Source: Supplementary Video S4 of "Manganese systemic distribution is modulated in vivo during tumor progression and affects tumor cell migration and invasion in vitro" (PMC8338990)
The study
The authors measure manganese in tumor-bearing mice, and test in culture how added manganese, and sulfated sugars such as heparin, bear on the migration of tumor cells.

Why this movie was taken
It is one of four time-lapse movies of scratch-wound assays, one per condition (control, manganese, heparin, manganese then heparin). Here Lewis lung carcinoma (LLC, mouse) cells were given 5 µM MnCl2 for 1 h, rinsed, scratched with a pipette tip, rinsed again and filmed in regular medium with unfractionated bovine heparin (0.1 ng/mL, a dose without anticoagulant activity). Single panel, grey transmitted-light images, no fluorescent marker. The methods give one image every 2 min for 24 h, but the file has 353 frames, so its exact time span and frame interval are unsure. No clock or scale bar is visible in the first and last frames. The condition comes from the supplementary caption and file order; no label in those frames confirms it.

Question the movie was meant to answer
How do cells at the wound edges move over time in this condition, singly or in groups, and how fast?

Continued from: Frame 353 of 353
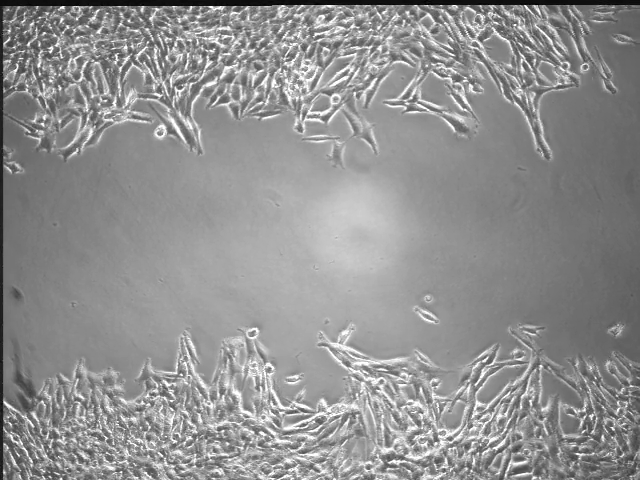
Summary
Scratching gives Lewis lung carcinoma cells free space, which they enter by protruding, gripping the dish and contracting, while contacts and tension decide whether neighbours follow or separate. Timing is in frames: 353 would span about 12 h at 2 min per frame, or 24 h at 4 min. The interval is probably uneven: until about frame 116, stretches in which both sheets change about twice as much per frame alternate with slower ones.

Around frames 1–55 the cells recovered: rounded, crowded edge cells became distinct, a few broke loose, and the gap narrowed by under a tenth. Over frames 55–115 several loose cells spread, polarized and crawled, some rejoined neighbours, and one lower-edge cell divided (105–107). From 115 to 226 compact edge cells gave way to spindles drawn out into the gap and linked fingers formed. From 226 to 353 fingers and bridges kept growing, snapping and rebuilding. More likely divisions followed near the notch (203–206), at a failed bridge (290–292) and in a recess (about 316–321).

Each sheet advanced by roughly seven rounded-cell widths, leaving about 55% of the gap width open. Actin, integrin and myosin roles are inferred, since none was labelled.

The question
The movie answers this partly. Mode is fairly clear: edge cells advance mostly as connected groups, first as lobes (frame 115), then as multicellular fingers (226, 353). Single cells leave often, but many stall, round up or rejoin (55–115, 143–187, 226–257), although a few remain alone at the end.

Speed is only relative. The gap closes by about 0.1% of its starting width per frame throughout, so if early frames span more time, advance was slower during recovery. The lower spike's released cell moved more than its own length between frames 69 and 89, then about two cell widths by 115, mostly along the margin. Without a scale or certain interval, no rate in micrometres per hour is justified. Division also adds to gap filling.

The companion films do not settle the manganese or heparin effects. Each has 1438 frames, so the ranking depends on an unknown time base. Frame for frame this wound closes fastest, but if all films span the same time it ends open like the control, whereas the manganese-only wound nearly closes. There is one film per condition.

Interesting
First, edge cells shift from compact to spindle-shaped and align toward the gap (115 to 226 to 353). Control cells also become spindle-shaped, so the change does not require manganese or heparin; recovery from scraping, lower crowding or a more mesenchymal state could explain it. Staining E-cadherin, vimentin and focal adhesions over time, with an unwounded sparse culture as control, would help separate these.

Second, isolation rarely brings a sustained run across the wound, for single cells or for a detached pair (143–187), whereas cells in contact with the sheet extend fingers. Contact may stabilize polarity, or anchored pioneers may simply guide followers. I am moderately confident of the pattern, from few cells. Tracking many cells before and after detachment, then blocking cadherins or ablating finger tips, would test it.

Third, a taut bridge failed within one frame (278–279), its spanning cell became a ball, and about eleven frames later that ball split in two. Cells entering mitosis are known to dismantle focal adhesions [PMC9106588], so mitotic entry may help break strands. Division is likely, causation weak. A histone reporter with a myosin inhibitor would test the order of events, and blocking mitotic entry would show whether bridges then last longer.

